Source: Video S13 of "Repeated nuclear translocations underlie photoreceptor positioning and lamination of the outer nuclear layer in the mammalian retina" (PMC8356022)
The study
The authors film photoreceptors in living retinae explanted from young mice, track the position of their nuclei along the apico-basal (radial) axis of the tissue, and test which parts of the cytoskeleton matter for that position. Most of the work is on rods.

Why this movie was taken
It is part of the description of cones, for comparison with rods. The retina is a postnatal day 3 explant from a Chrnb4.EGFP reporter mouse, in which EGFP is mostly restricted to cones; no drug is mentioned. Single narrow panel: one cone was segmented by hand and coloured green, a red dot marks its nucleus, and the remaining EGFP signal is white. The green and red are added by the authors, not separate fluorescent markers. Two-photon z-stacks (1 µm steps) were taken every 10 min at 37°C; the printed clock (hh:mm) runs from 00:00 to 09:50. Scale bar 10 µm. The caption does not say which end of the frame is apical.

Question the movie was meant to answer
Does the nucleus of a cone change position along the cell's long axis over these hours, and if so in which direction and how fast?

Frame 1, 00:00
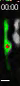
This cell is a young postmitotic cone in the P3 mouse retina, where cones and newborn rods still share the outer tissue with dividing progenitors. A cone spans this layer as a bipolar cell: an apical process reaches the outer surface, where the inner segment forms, and a basal process will make the synaptic terminal. Its nucleus occupies most of the soma and can shift between the two. Fixed-tissue work in mouse indicates that cone somata start near the apical surface, sit deeper around the first postnatal week and return before the retina matures. Motors on microtubules, actomyosin contraction or pushing by crowded neighbours could each move the nucleus; this untreated recording tests whether and how fast it moves, not which force is responsible.

At the start, the cone's soma bulges around the marked nucleus between a thick, EGFP-rich process and a thinner, fainter one. The thick process is probably apical, because it is swollen like a forming inner segment and ends level with the neighbouring cone's similar process. On that reading, the nucleus lies roughly 30 µm from the apical tip, about 10 µm deeper than its neighbour's soma, so cones here do not share one depth. One frame cannot show whether either is moving.

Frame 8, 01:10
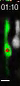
The cone's nucleus is moving basally, away from the presumed apical tip and toward the thin process, covering about 4-5 µm in 70 min (roughly 4 µm/h) in small, uneven steps. The soma travels with it, while the apical tip stays within about 1 µm of its starting level, so the apical process between them lengthens. The cell body is therefore translocating within a cell that probably remains anchored at its apical surface, rather than the whole cone drifting. The faint basal process also seems to reach a few micrometres deeper, though its dim end is hard to place.

The neighbouring cone's soma descends about 5 µm too, mostly within the first 20 min and then largely stalls, with its own tip nearly fixed. This difference in timing argues against a uniform tissue shift. Microtubule motors, actomyosin contraction or local crowding could each produce such movement. The direction fits the deepening inferred from fixed mouse retinae.

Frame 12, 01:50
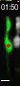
The cone's nucleus holds its depth for about 20 min, drifts back apically by about 2 µm, then shifts another 4-5 µm apically in the last 10 min. The soma follows it, so the earlier basal descent was not steady one-way transport.

Part of this rise is probably shared movement of the tissue or explant: over the same last 20 min the cone's apical tip moves about 3 µm in the same direction, as does the neighbour's tip. That covers most of the first drift but less than half of the final step. Measured against its own tip, the nucleus regains about 3 µm, nearly all of it in that last step and only a little above the measurement error. The neighbour's soma barely moves while its tip rises, so its tip-to-soma distance grows by about 3 µm; a rigid shift alone cannot explain both cells.

A brief apical motor-driven step, relaxation of a stretched apical process or a push from moving neighbours would each fit. One 10-min step cannot separate them, nor show lasting reversal.

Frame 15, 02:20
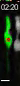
The cone's nucleus makes a rapid apical leap. It first slips about 2 µm basally and pauses, then moves about 9 µm toward the apical tip within 10 min. That is at least 50 µm/h, over ten times the early basal rate. The soma moves with it, and the thin neck below the apical swelling shortens and thickens.

The leap cannot be tissue drift: the apical tip stays put while the neighbour's soma descends about 3 µm over the same step. The nucleus now lies about 27 µm from the tip, closer than at the start, so its earlier descent is fully reversed.

The soma's basal end tapers into a still-extended process, so the cell body has moved within an elongated cell. In photoreceptors, microtubule minus ends generally face apically, so dynein could probably pull the nucleus this way at this speed. Actomyosin contraction behind the nucleus, recoil of a stretched apical process or displacement by unlabelled neighbours remain possible.

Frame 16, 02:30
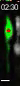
The cone's nucleus makes a second apical leap, again about 9 µm in 10 min, so it has covered some 18 µm in 20 min, at about 55 µm/h. It now lies about 17 µm from the apical tip, far shallower than its starting 30 µm. The tip stays put, and the soma fills much of what was the apical process.

The neighbour's soma meanwhile moves 3-4 µm basally, again ruling out shared drift. The basal process keeps its deep end and is drawn out behind the soma, with a small swelling near the soma's former basal edge that is probably cytoplasm left behind. The cell body is therefore moving through a cell extended at both ends, not pulling its basal process up.

Recoil of the apical process now looks insufficient alone, because the nucleus has gone well past its starting depth. Sustained dynein-driven pulling or actomyosin squeezing from behind fits better, though neighbours could still contribute.

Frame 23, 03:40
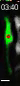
The cone's fast apical run has ended, and its nucleus is moving basally again. It slips back about 2 µm in the first 10 min, wavers within about 2 µm for the next 50 min, then moves 4-5 µm basally in the last 10 min (roughly 27 µm/h). The net retreat of about 7 µm leaves it about 23 µm from the apical tip, still shallower than at the start.

The tip stays within about 1 µm, so the apical process lengthens and narrows behind the nucleus. The neighbour's soma shifts only about 1 µm in the last step, so shared drift explains little of it. The soma's basal end tapers further into the process just before that step, perhaps opening a path for the nucleus, although one frame is weak evidence.

The apical drive was therefore a short burst, not sustained as I suggested. Kinesin, changing dynein-kinesin balance, actomyosin or crowding could each produce the return. The basal process stays extended, and its end brightens and reaches perhaps 2 µm deeper.

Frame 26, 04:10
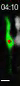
The cone's nucleus keeps sinking basally, about 5 µm in 30 min (roughly 10 µm/h), in two steps of 2-3 µm separated by a 10-min pause. It now lies about 28 µm from the apical tip, so it has given back most of its apical run. The tip stays within about 1 µm, and the apical process lengthens and narrows as the soma withdraws. The basal process still reaches its former depth, though its EGFP signal is fainter, perhaps because part of it left the imaged planes.

The neighbour's soma does the opposite: after holding its depth, it moves about 6 µm apically in one 10-min step, then 4-5 µm more, toward a nearly fixed tip. The two somata end up almost level. Fast apical runs therefore occur in both cells at different times, which suggests cell-by-cell control, perhaps intermittent dynein engagement, with slower basal return by kinesin, actomyosin or crowding. Opposite movement could also mean that they displace each other, but two cells cannot establish that.

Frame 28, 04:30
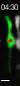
The cone's nucleus has paused. For 20 min it stays within about 1 µm of its depth, still some 28 µm from a nearly fixed apical tip and close to where it began, so the basal return has stopped for now. The soma keeps reshaping: the apical process just above it narrows and the cell body becomes more distinct, probably as cytoplasm finishes redistributing after the nucleus withdrew. The basal process reaches its former depth and shows more continuously, so its earlier dimming was probably not retraction.

The neighbour's soma sinks about 4 µm in two similar steps (roughly 12 µm/h), its tip fixed and its neck lengthening and thinning. It thus repeats this cone's pattern of a fast apical run followed by slower basal return. Because this cone does not move apically in exchange, simple mutual displacement looks less likely. Unlabelled neighbours could still push, and kinesin, actomyosin or crowding all remain candidates for the return.

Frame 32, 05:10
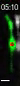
The cone's basal return resumes after its pause. The nucleus steps about 3 µm basally in the first 10 min, recoils about 1 µm (close to the measurement error), then sinks another 2 µm over 20 min, a net rate of roughly 6 µm/h. It now lies about 32 µm from the apical tip, slightly deeper than at the start and near its early maximum, so the apical run has left no lasting gain.

The tip stays within about 1 µm, and the apical process thins into a neck below a more distinct swelling, probably the forming inner segment. The basal process keeps its deep end while the soma moves into it, so the cell body is moving through an already extended cell.

The neighbour's soma holds its level for most of the interval, then sinks perhaps 2 µm as its neck thins. Both cones thus settle basally, with different timing. Kinesin, actomyosin or gradual displacement by crowded neighbours all fit this slow, halting descent.

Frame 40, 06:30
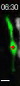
The cone's nucleus now wavers around its deep position rather than continuing to sink. It moves about 2 µm basally over 30 min, returns about 4 µm apically over 20 min (roughly 12 µm/h), then goes about 4 µm basally again over 20 min and pauses. The apical step is far slower than the earlier 55 µm/h burst, and it stops early, so fast runs are not the only apical movement here.

Part of the last descent is probably shared tissue drift, because both cones' apical tips also shift about 2-3 µm basally by 06:30. Relative to its own, now fainter tip, the nucleus ends still near 32-33 µm, with almost no net gain in depth.

The neighbour's soma sinks about 5 µm before that drift, even while this cone's nucleus moves apically, so the two remain independently timed or locally displace each other. A shifting balance of dynein and kinesin, actomyosin or jostling by unlabelled cells could produce this back-and-forth.

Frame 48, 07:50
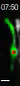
The cone's nucleus leaves its wavering plateau and settles at its deepest level so far. It holds until 06:50, then sinks about 2 µm by 07:00, of which only 0.5-1 µm is shared drift of the apical tip. Over the next 20 min it moves another 4 µm basally (roughly 12 µm/h) in two steps of about 2 µm each, while the tip stays put. It then stalls, and later shifts of 1-2 µm are close to the measurement error. It ends about 39 µm from the tip, a true gain of about 5 µm.

The spindle-shaped soma becomes more compact, and the neck above it lengthens and thins. The basal process roughly keeps its end while the soma advances into it, so this is still translocation inside an extended cell. The apical process also bows, suggesting that it is not pulled taut; lateral crowding could bend it.

The neighbour's soma sinks about 6 µm by 07:00, before this cone's main step, then becomes too indistinct to track. Kinesin, actomyosin or crowding could each drive this intermittent descent.

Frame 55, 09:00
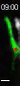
The cone's nucleus makes one more basal excursion and then gives it back abruptly, so 39 µm from the tip was not a final resting depth. After a 10-min hold it sinks about 5 µm by 08:20. The apical tip shifts the same way by about 2 µm and the basal end by at least as much, so only some 3 µm is true translocation, to about 42 µm from the tip. It stays there until 08:30, then moves 6-7 µm apically within 10 min. About 5-6 µm of that is relative to the tip, at least 30 µm/h, so this is a fast step smaller than either leap of the early burst. By 08:50 it slips back about 2 µm, then rises again, partly with the tip, ending near 37 µm.

The neck just above the soma is thinnest at the deepest point. A wedge of cytoplasm appears there with the fast step, thins as the nucleus slips back, and is longest at 09:00. This fits dynein pulling or squeezing from behind. The soma also shifts sideways toward the neighbour and the apical process straightens, so lateral jostling or tension probably contributes. The basal process stays extended.

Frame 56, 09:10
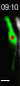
The cone's nucleus makes a new fast apical run, the largest single step so far: about 14 µm in 10 min, or at least 80 µm/h. It ends about 23 µm from the apical tip, shallower than at the start, so one step cancels hours of halting basal descent. The tip stays within about 1 µm, ruling out shared tissue drift.

The soma travels with the nucleus and broadens around it in what was the apical process, with cytoplasm trailing on its basal side. The thin basal process keeps its deep end and lengthens behind the soma, so the cell body again moves inside an extended cell. The nucleus also shifts back sideways, away from the neighbour, mostly because it follows the slanted process.

Rapid apical bursts therefore recur in this cone, even from great depth. Intermittent dynein pulling probably fits best, and the cytoplasmic wedge seen beforehand may have opened the path. Actomyosin squeezing from behind or a push from unlabelled cells remains possible.

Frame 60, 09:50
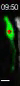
The cone's nucleus extends its apical run in stages rather than one continuous pull. It holds for 10 min, advances 5-6 µm in the next 10 (about 33 µm/h), pauses again, then gains another 2 µm, of which about 1 µm may be shared with the tip. It ends about 17 µm from the tip, matching its shallowest earlier position. The soma follows the slanted process, while the basal process keeps its deep end and lengthens behind it. The kink in that process near the soma's former level suggests that it is not pulled taut.

Unlike after the first burst, no basal return is seen, but the recording stops here. Over nearly 10 h the nucleus ranged between about 17 and 42 µm from the tip, with its main apical bursts at 55-80 µm/h and mostly slower, halting basal movement. Its net apical gain of some 13 µm therefore depends on when filming ended. Intermittent dynein pulling with slower opposing drift probably fits best, but actomyosin and crowding remain untested here.

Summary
This P3 cone moves its nucleus and surrounding soma within a cell that stays extended at both ends. Its presumed apical tip shifts only a few micrometres, largely with the tissue, and the thin basal process keeps roughly the same reach, so the processes on either side lengthen and shorten as the soma passes.

The nucleus starts about 30 µm from the tip and sinks at roughly 4 µm/h until 01:10. Between 02:10 and 02:30 it runs about 18 µm apically, to 17 µm from the tip. It then returns basally in halting steps, passing its starting depth by 05:10, wavering around 32-34 µm until 06:30 and reaching about 42 µm at 08:20-08:30. A fast partial recovery by 08:40 precedes a second burst, about 14 µm between 09:00 and 09:10, and staged advances bring it back to 17 µm by 09:50.

In mouse cones, breaking the LINC complexes that link nucleus to cytoskeleton leaves nuclei stranded basally, which was read as loss of dynein's apical pull; basal movement was thought to be kinesin-driven or passive (PMC3465324). Intermittent dynein pulling with slower basal return probably fits best here too, but no force is reported in this movie, and actomyosin and crowding are untested.

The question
Yes, this cone's nucleus moves along the long axis, in both directions. Most of the recording is slow or halting basal movement, commonly 4-18 µm/h with one step near 30 µm/h, interrupted by pauses and smaller apical shifts. Apical bursts are rarer and faster, 55-80 µm/h, with apical steps of intermediate speed between 08:30 and 08:40 and between 09:20 and 09:30 (roughly 30-40 µm/h); single-step values are minimum speeds given 10-min sampling.

Frames 02:10-02:30 and 09:00-09:10 show the bursts; 00:00-01:10 and 02:30-08:20 show mostly basal movement. The movie answers clearly for this cell, but only partly for cones generally: one cell was marked, apical polarity is inferred, and the net apical gain of 13 µm depends on when filming stopped.

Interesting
1. *Apical and basal movement differ in speed.* They may have different drivers, such as dynein bursts against kinesin or crowding. The asymmetry is clear for the two bursts, although intermediate apical steps overlap the fastest basal one; the mechanism is a guess. Faster imaging with acute dynein, kinesin or myosin II inhibition, ideally in single cones, would test it.

2. *The apical neck changes before the second burst.* It is thinnest at 08:20; cytoplasm fills it with the fast step at 08:40, thins again at 08:50, and forms the longest wedge at 09:00, just before the burst. This could widen the path, or cytoplasm could be pushed ahead by squeezing from behind. Confidence is low: it is one sequence, and hand segmentation may affect width. Membrane, nuclear-envelope and myosin reporters across many bursts would show which change comes first.

3. *Neighbouring cones move out of step.* The neighbour sinks during this cone's first burst and rises between 03:50 and 04:10 while this cone sinks. This suggests cell-by-cell timing or local displacement. Asynchrony is fairly sure, its cause is not. Tracking all nuclei in 3D, with motor disruption in isolated cones, could separate these.

